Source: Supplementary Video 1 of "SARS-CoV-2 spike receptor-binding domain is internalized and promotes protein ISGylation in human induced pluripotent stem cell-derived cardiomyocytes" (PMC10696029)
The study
The authors add the receptor-binding domain of the SARS-CoV-2 spike protein (S-RBD) to human cardiomyocytes differentiated from induced pluripotent stem cells (iPSC-CMs), with or without the receptor ACE2, and examine where the protein goes and how the cells respond.

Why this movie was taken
It is the live-imaging part of the work on S-RBD in these cells. The cells are ACE2 wild-type iPSC-CMs, imaged by confocal microscopy on day 28 of differentiation. They were transduced on day 21 with an AAV2 virus encoding DsRed-RAB5A (red; RAB5A is an early endosome marker) and given recombinant S-RBD fused to superfolder GFP (S-RBD-sfGFP, green) 10 min before imaging. It is a single merged view with a printed clock in minutes (0m in the first frame); the frame interval is not stated. Scale bar 2 µm. The last frame also reads 0m and has white circles with crosses; their meaning is not stated, and the sequence may restart or be replayed with these marks.

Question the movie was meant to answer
Where are the green and red signals relative to each other, and does their position change over time?

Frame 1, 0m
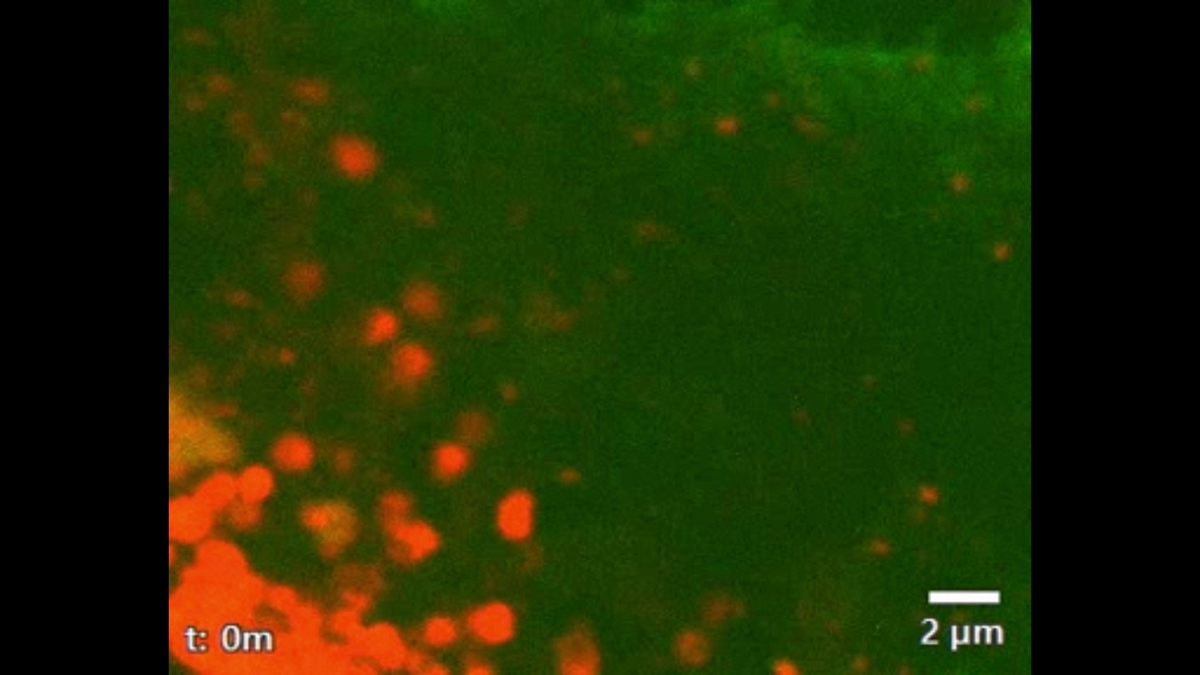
This is part of a human iPSC-derived cardiomyocyte whose early endosomes are labelled by DsRed-RAB5A. RAB5A is a small GTPase that, when GTP-bound, recruits tethering and fusion factors to endosomes. Vesicles budding from the plasma membrane fuse with these compartments, where cargo is sorted for recycling or degradation. S-RBD-sfGFP can bind ACE2 on the cell surface, and the experiment asks whether the bound protein is then carried into this pathway. Purified sfGFP keeps about half to three quarters of its brightness at pH 6–6.5 (PMC12535197), so cargo in early endosomes should stay visible.

About ten minutes after S-RBD was added, the RAB5A compartments are graded across the cell: small puncta are scattered through the thin-looking cytoplasm, while round bodies of about 1 µm crowd into a saturated cluster at one corner, probably nearer the nucleus. Overexpressed RAB5A may have enlarged some of them, as it does in other cells.

S-RBD has barely marked the cell. The faint haze is no stronger over most of the cytoplasm than in the darkest area beyond the margin, so much of it is probably background or free protein; only a weak band along that margin, far from the cluster, may be surface-bound. Most RAB5A bodies show no distinct S-RBD, but two patches beside the cluster carry both signals, one touching a RAB5A-rich vesicle. They could be early internalised cargo, though autofluorescence or out-of-focus overlap could look the same, and one frame cannot show uptake.

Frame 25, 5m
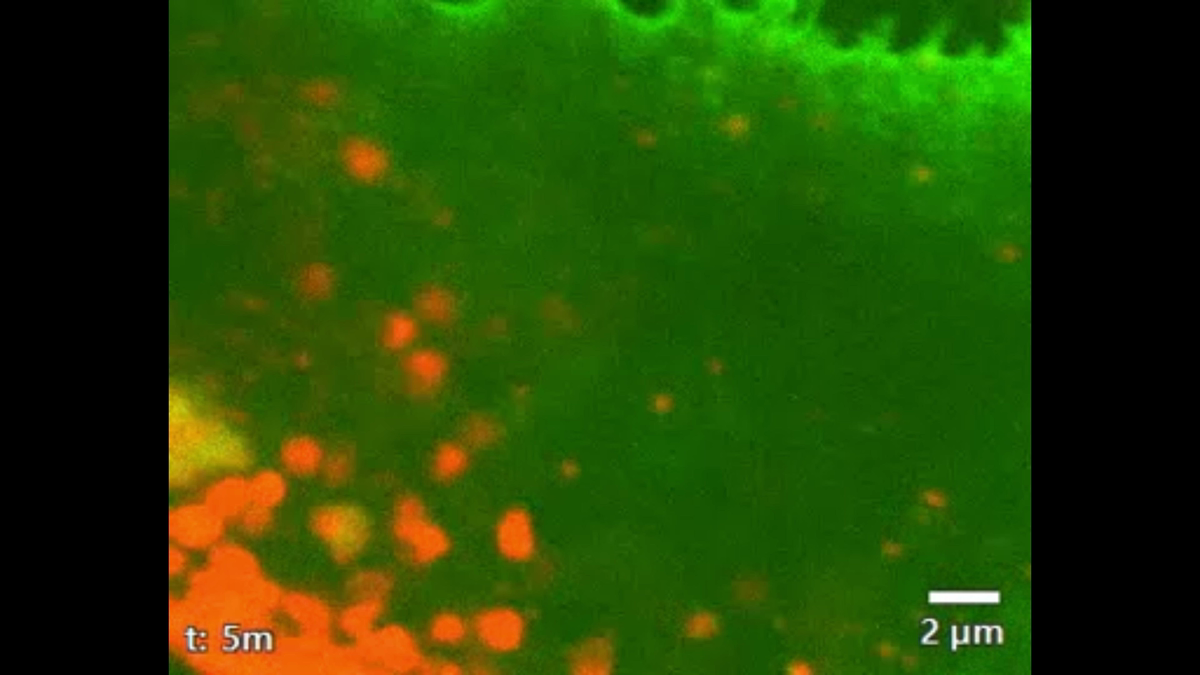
S-RBD is building up on or in the cell, most strongly at its margin. The band there has become a bright, scalloped border with short spikes and rounded dark bays, standing more than twice as far above the space beyond as before. If that space is medium, free protein alone does not explain this local rise, and binding to surface receptors such as ACE2 on a ruffled or retracting edge is a likely cause. A focus shift may have helped sharpen it.

The haze needs more caution. The space beyond the margin also brightens, by roughly three quarters as much as the cytoplasm, so most of the general rise is background, medium or a changed signal level, and even the RAB5A cluster shifts in tone with it. The two mixed patches beside the cluster still gain S-RBD over the nearby cytoplasm and keep their places, as expected if cargo is collecting there, though a higher signal level could also enlarge this contrast.

Large RAB5A bodies mostly drift by a fraction of a micron, keeping their arrangement, and most still lack distinct S-RBD. Small outer puncta rearrange more, and a few near the margin now carry both signals: possible early uptake, but not a vesicle caught entering.

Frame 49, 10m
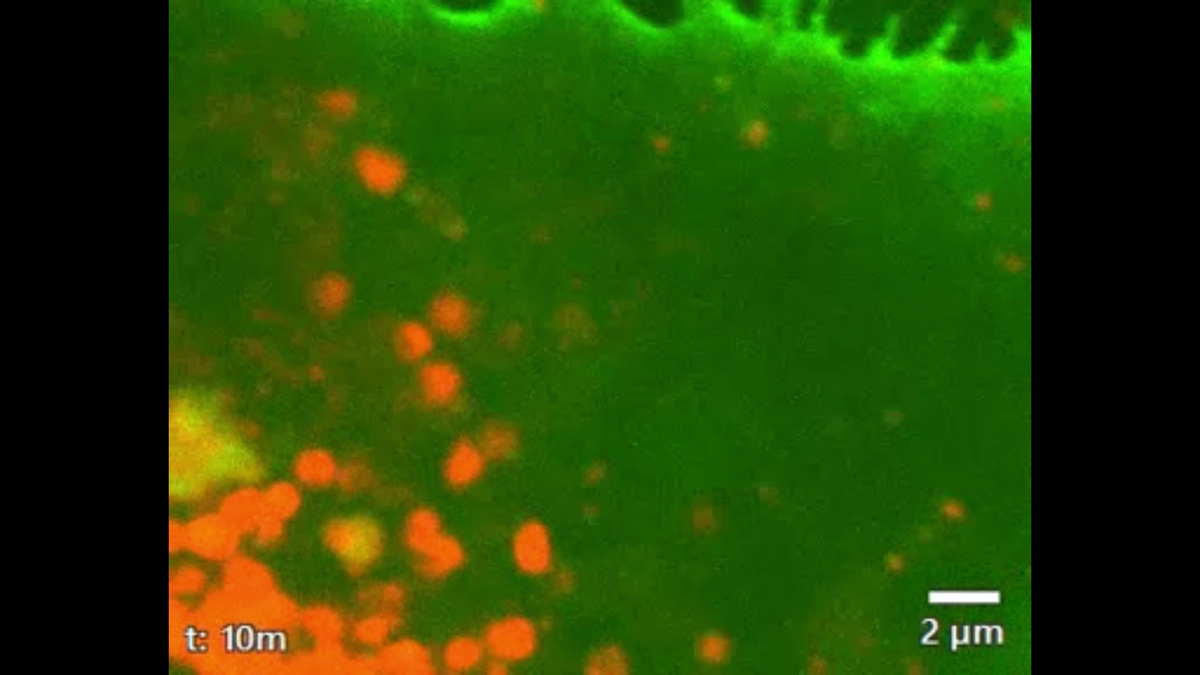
S-RBD continues to concentrate at the cell margin, where the border sharpens and the haze just behind it thins slightly. Slender S-RBD-coated processes now separate the dark bays, some about 1 µm long. They look like retraction fibres or filopodia, which would fit surface-bound protein on a pulling or remodelling edge, although refocusing could also reveal them.

Beside the cluster, the smaller mixed body now gains the most S-RBD: its peak rises by about a third over the nearby cytoplasm, while the general haze hardly changes. That favours local accumulation more than the previous interval did, though a small focus change could add to it, because its RAB5A signal rises too. It stays against its RAB5A-rich partner, as docked or partly mixed compartments would. The larger patch looks bigger mainly because more of it has moved into view; its S-RBD level is almost unchanged.

Nearly all large RAB5A bodies move together by about half a micron, so this is cell or stage drift, not vesicle transport. They still lack distinct S-RBD. Some outer puncta follow the drift; others disappear or appear, consistent with mobile endosomes or movement through focus.

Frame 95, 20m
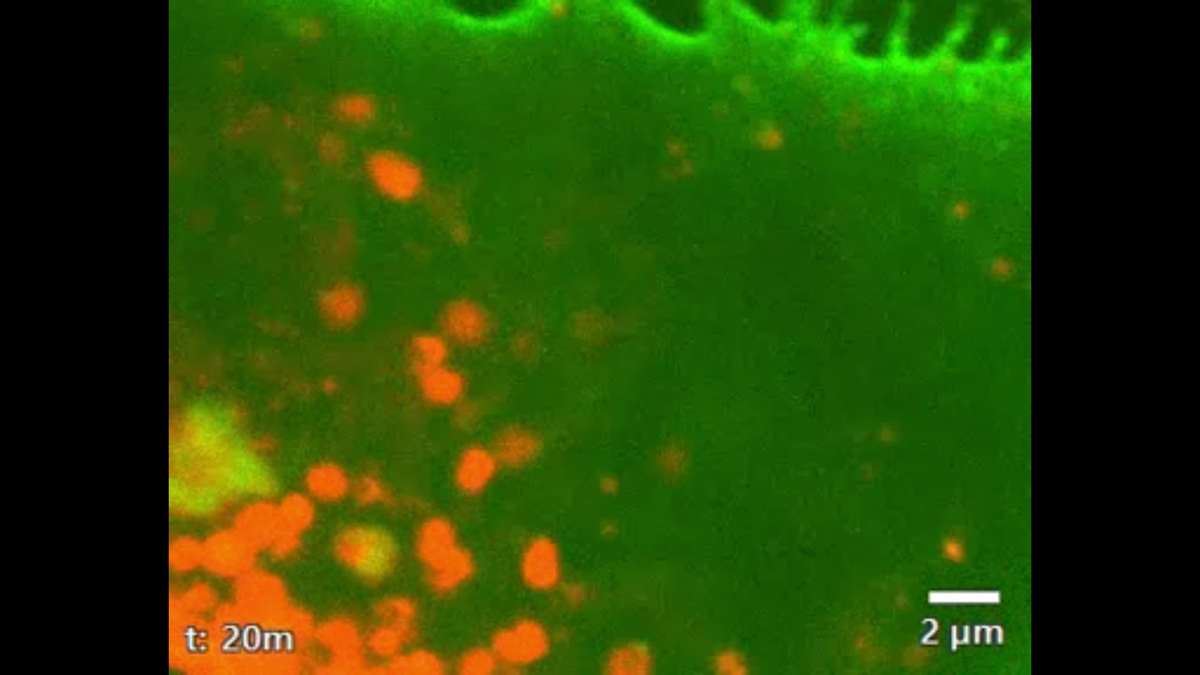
Ten minutes on, S-RBD and RAB5A still lie largely apart. The larger mixed patch shifts further in balance toward S-RBD, but this is because its other signal, in the RAB5A channel, falls by about a tenth while S-RBD stays level, so it shows no new cargo. Most large RAB5A bodies stay without S-RBD. In the smaller mixed body, an S-RBD-rich side and a RAB5A-rich side are now easier to tell apart. That favours abutting compartments or separate membrane domains over free mixing; cargo leaving a RAB5A stage is possible, but no transfer is visible.

Two RAB5A bodies above the cluster, separate until at least 15m, now touch without merging. RAB5A effectors tether early endosomes in other cells, so this may be docking, though overlap in depth could look similar.

The large bodies again drift together, by roughly 0.4–0.5 µm. Two outer puncta near the margin appear to move against that drift, suggesting independent motion or local cell deformation. Another outer endosome, far from both margin and cluster, brightens in RAB5A by about half and carries a weak S-RBD excess that large bodies of equal or greater RAB5A brightness mostly lack, a modest candidate for cargo. The margin keeps its S-RBD coat and slender processes, so much of the protein probably remains surface-bound.

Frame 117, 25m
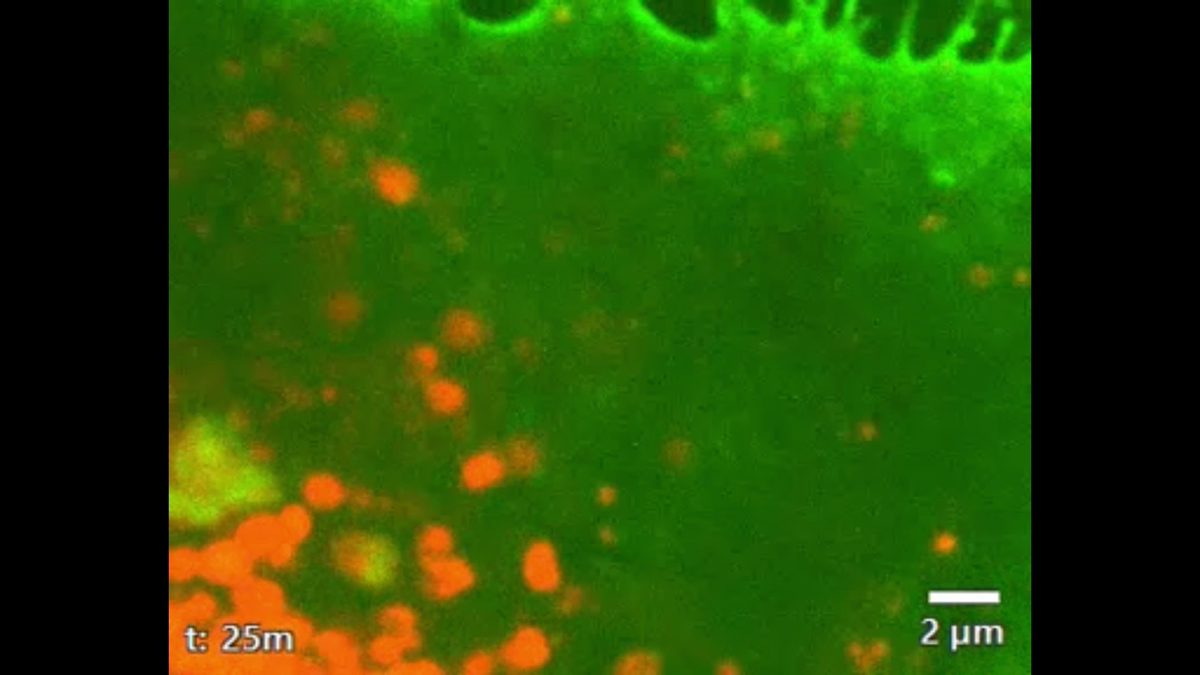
S-RBD now reaches further inward from the cell margin. A mottled zone a few microns deep forms behind the border, with a small, bright S-RBD spot at its inner edge that has no obvious RAB5A. It could be newly internalised cargo that has not met a RAB5A endosome, but a membrane fold or surface cluster coming into focus would look the same. Several RAB5A bodies dim and the marginal processes sharpen, so focus has probably shifted.

The two RAB5A bodies that touched at 20m are apart again, so that contact was at most transient docking and did not lead to fusion. In the smaller mixed body the RAB5A side fades while the S-RBD side does not; RAB5A loss during maturation is possible, though defocus is as likely. The larger patch stays S-RBD-rich.

Large bodies barely move, while several outer puncta appear to shift toward the cluster side by roughly 0.3–0.8 µm, along the visible margin rather than away from it. If they are the same puncta, this suggests transport or local contraction rather than whole-cell drift.

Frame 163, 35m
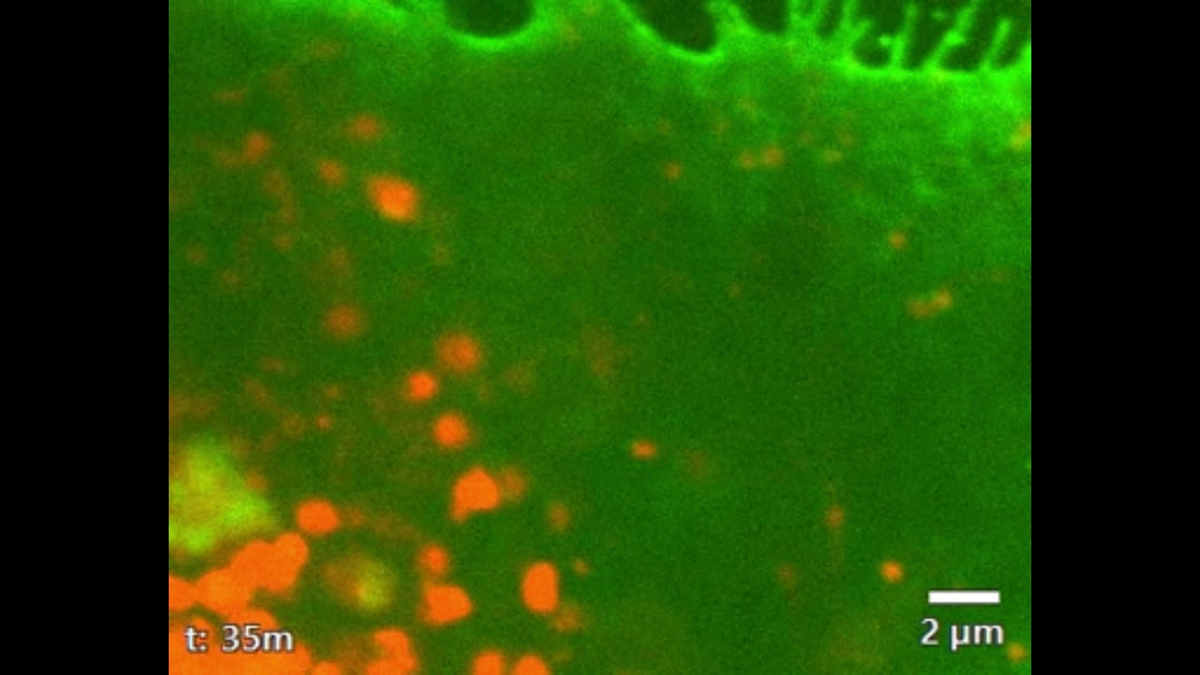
Small peripheral RAB5A endosomes now move toward the cluster side past a steadier population of large ones. The large bodies and the margin's bays shift together by about 0.5–0.8 µm, as in cell or stage drift. Several outer puncta travel about 1–1.5 µm beyond this, roughly parallel to the visible margin. Motor-driven transport is likely, but their shared direction could also mean cytoplasmic flow or local contraction. Two of them, still separate at 25m, have closed up by 30m into an elongated pair, perhaps docking, with a distinct S-RBD excess by 35m; this is a candidate for internalised cargo.

The bright S-RBD spot seen behind the margin at 25m is gone by 30m, so its uptake remains unproven. S-RBD still coats the margin and its processes.

Beside the cluster, the smaller mixed body loses more of its RAB5A side, leaving a compact S-RBD-rich spot. RAB5A shedding during maturation would fit, but both sides dim, so defocus is still possible. One large RAB5A body gains a short protrusion, either a tubule or an attached vesicle.

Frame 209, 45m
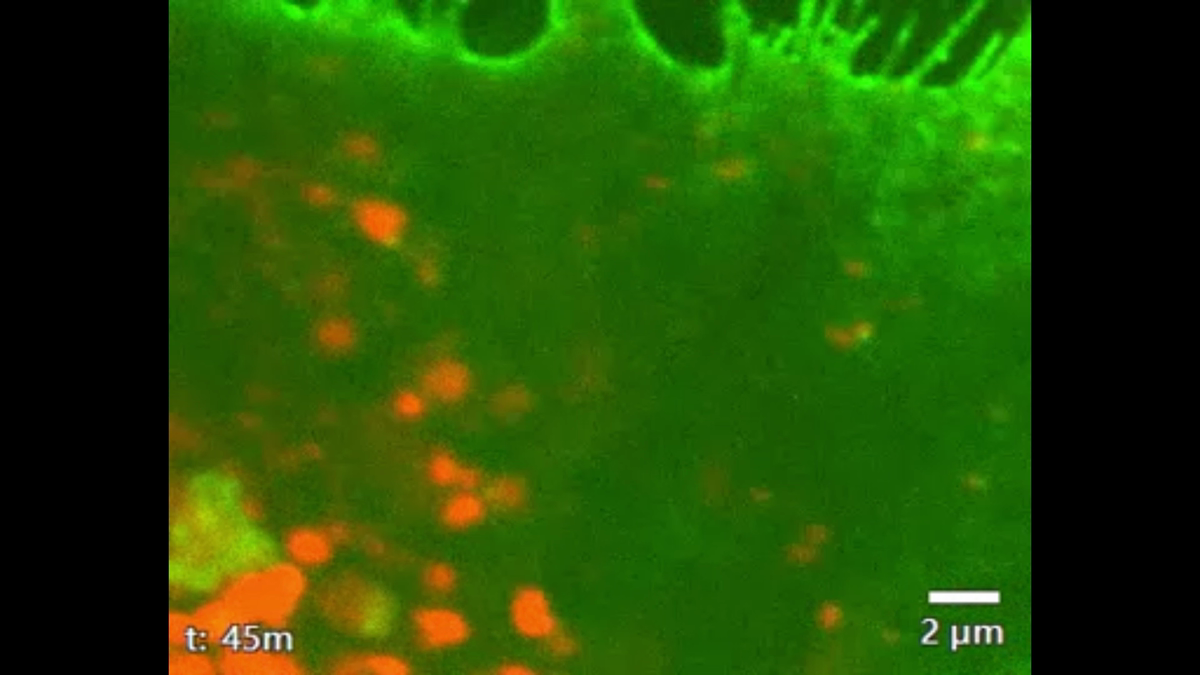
Outer RAB5A endosomes continue toward the cluster side, and one now looks like the better candidate for S-RBD cargo. The elongated pair keeps its form from 35m through 45m while moving about 2 µm beyond the whole-cell drift of roughly 0.7 µm. One end is richer in S-RBD and the other in RAB5A. Moving as a unit favours tethered vesicles or one endosome with separate domains over chance overlap. A close neighbour moves the same way by only about half as much, so motor transport and local flow both remain possible.

A second candidate lies just behind the margin: a compact spot rich in both markers, near the field edge at 35m and distinct at 40m and 45m. It may be an endosome with cargo, although surface S-RBD above it could add overlap.

Near the cluster, two large RAB5A bodies draw together after 40m, with a smaller one or a tubule between them. This may be docking; they have not merged.

The smaller mixed body's RAB5A side is broader but dimmer still, while its S-RBD side holds nearly steady. Gradual RAB5A loss fits, but broadening also fits defocus of that side. Behind the margin, the mottled S-RBD zone brightens slightly at depth, which could be uptake or a sloping surface entering focus.

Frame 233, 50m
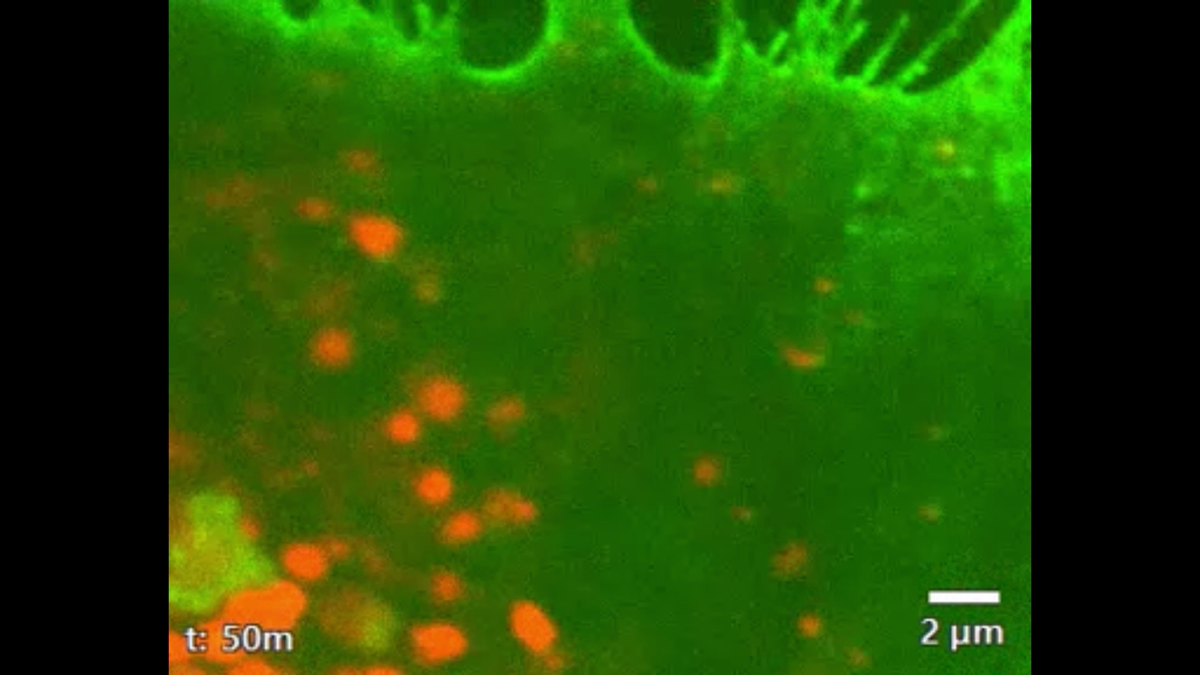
The side of the cell away from the RAB5A cluster is probably deforming or flowing as a sheet, which weakens my 35m view that motor transport was likely. Large RAB5A bodies drift together by about 0.4 µm. Beyond that, outer puncta all shift toward the cluster side, from a few tenths of a micron nearer it to over 1 µm farthest away. The far end of the S-RBD-coated margin moves the same way, as local contraction or spreading retraction would produce; independent motors would give more varied paths.

The candidate cargo endosome moves with this field, but becomes a RAB5A-rich crescent with only a trace of S-RBD. Rotation, defocus or cargo loss could explain that. Just behind the margin, the mottled zone resolves into small S-RBD spots. The one that also carries RAB5A is the spot seen since 35–40m; it shifts about 0.9 µm with its surroundings and keeps both signals, so it remains an uptake candidate.

Near the cluster, the small bridging body is gone and a gap separates the two large bodies, so this apparent docking has again not ended in fusion.

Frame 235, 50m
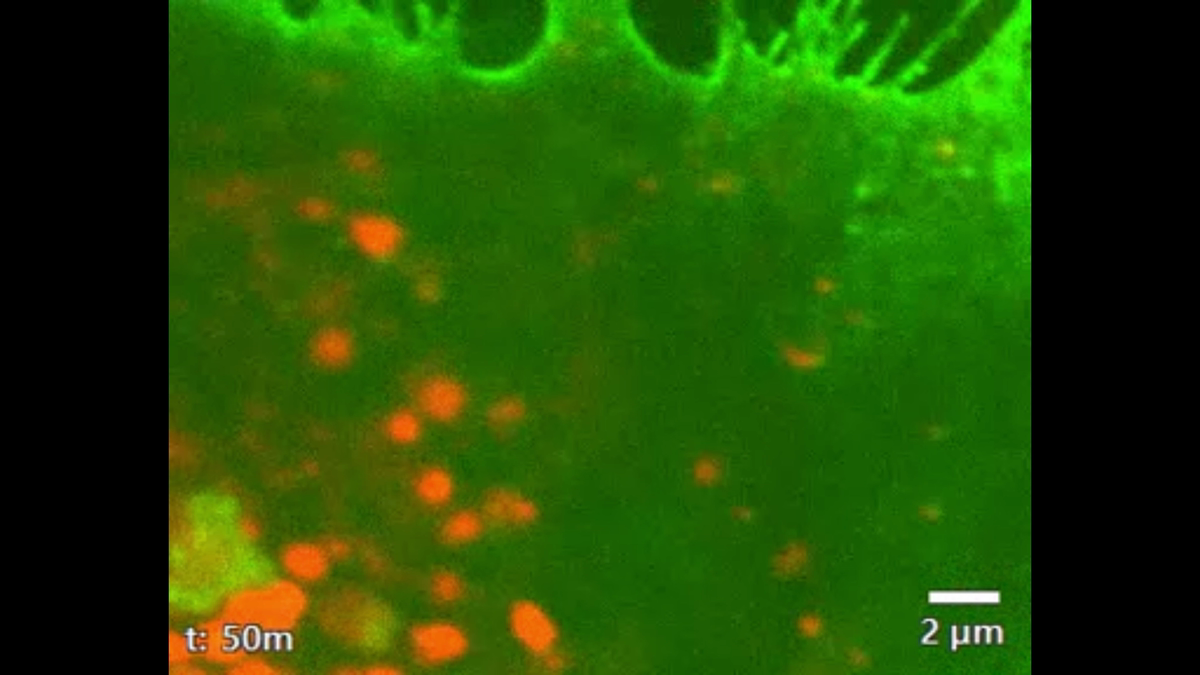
The cell shows no change here: the clock still reads 50m, and every RAB5A body, S-RBD spot and marginal process keeps the same place and shape. This is almost certainly the same time point held on screen, so the stillness does not mean that endosome movement or the deformation of the cell has stopped. It also adds no new evidence on whether the crescent-shaped endosome or the mixed spot behind the margin carries internalised S-RBD.

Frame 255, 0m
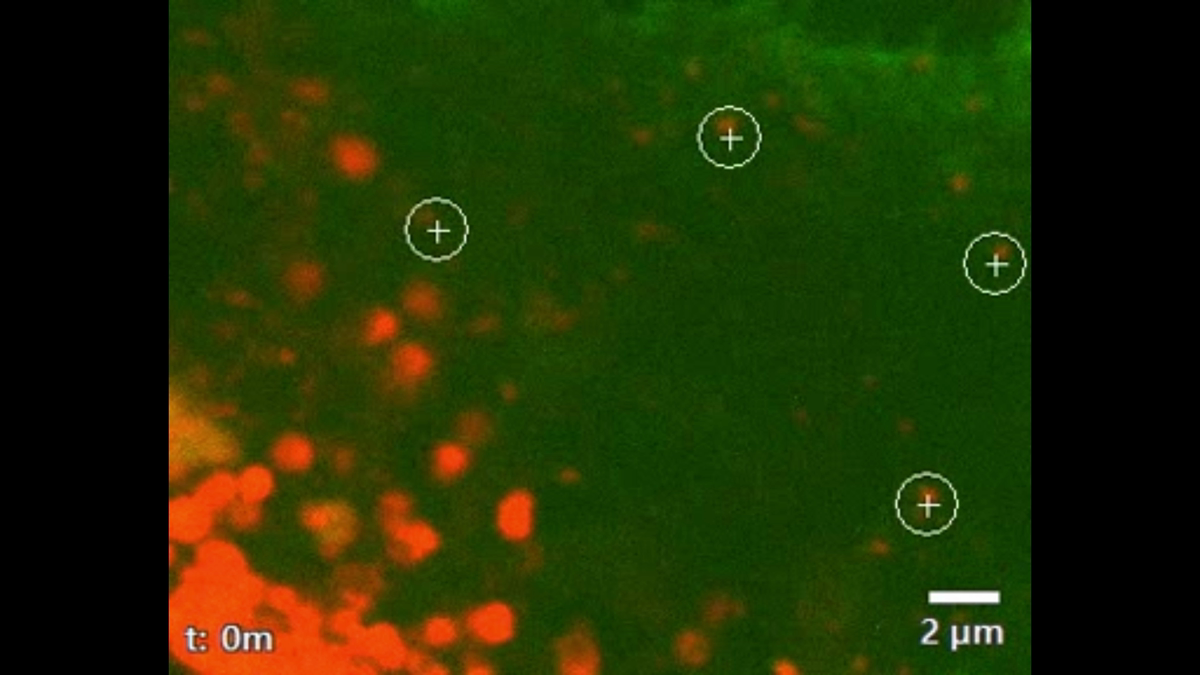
The cell has not released its S-RBD or reversed its movements: the clock is back at 0m, so the recording restarts, now with four marks beside faint RAB5A puncta, probably endosomes to be followed. At this start, none of the four carries distinct S-RBD.

Set against 50m, the restart shows the net change. S-RBD goes from a weak haze to a strong coat on the margin, and both mixed patches beside the RAB5A cluster become richer in it, although the space beyond the margin is also darker at 0m, so part of the difference is overall signal level. Most large RAB5A bodies remain without obvious S-RBD. They move about 2–3 µm in a largely kept arrangement, and the margin follows in the same direction by about 1–2 µm, as drift or cell-wide displacement would produce.

Allowing for that shift, faint bodies carrying both signals at 50m lie near where the two marked puncta closer to the margin and the cluster side would be expected. They may be endosomes that gained S-RBD, but their identities are untraced here, and the brighter haze could add overlap.

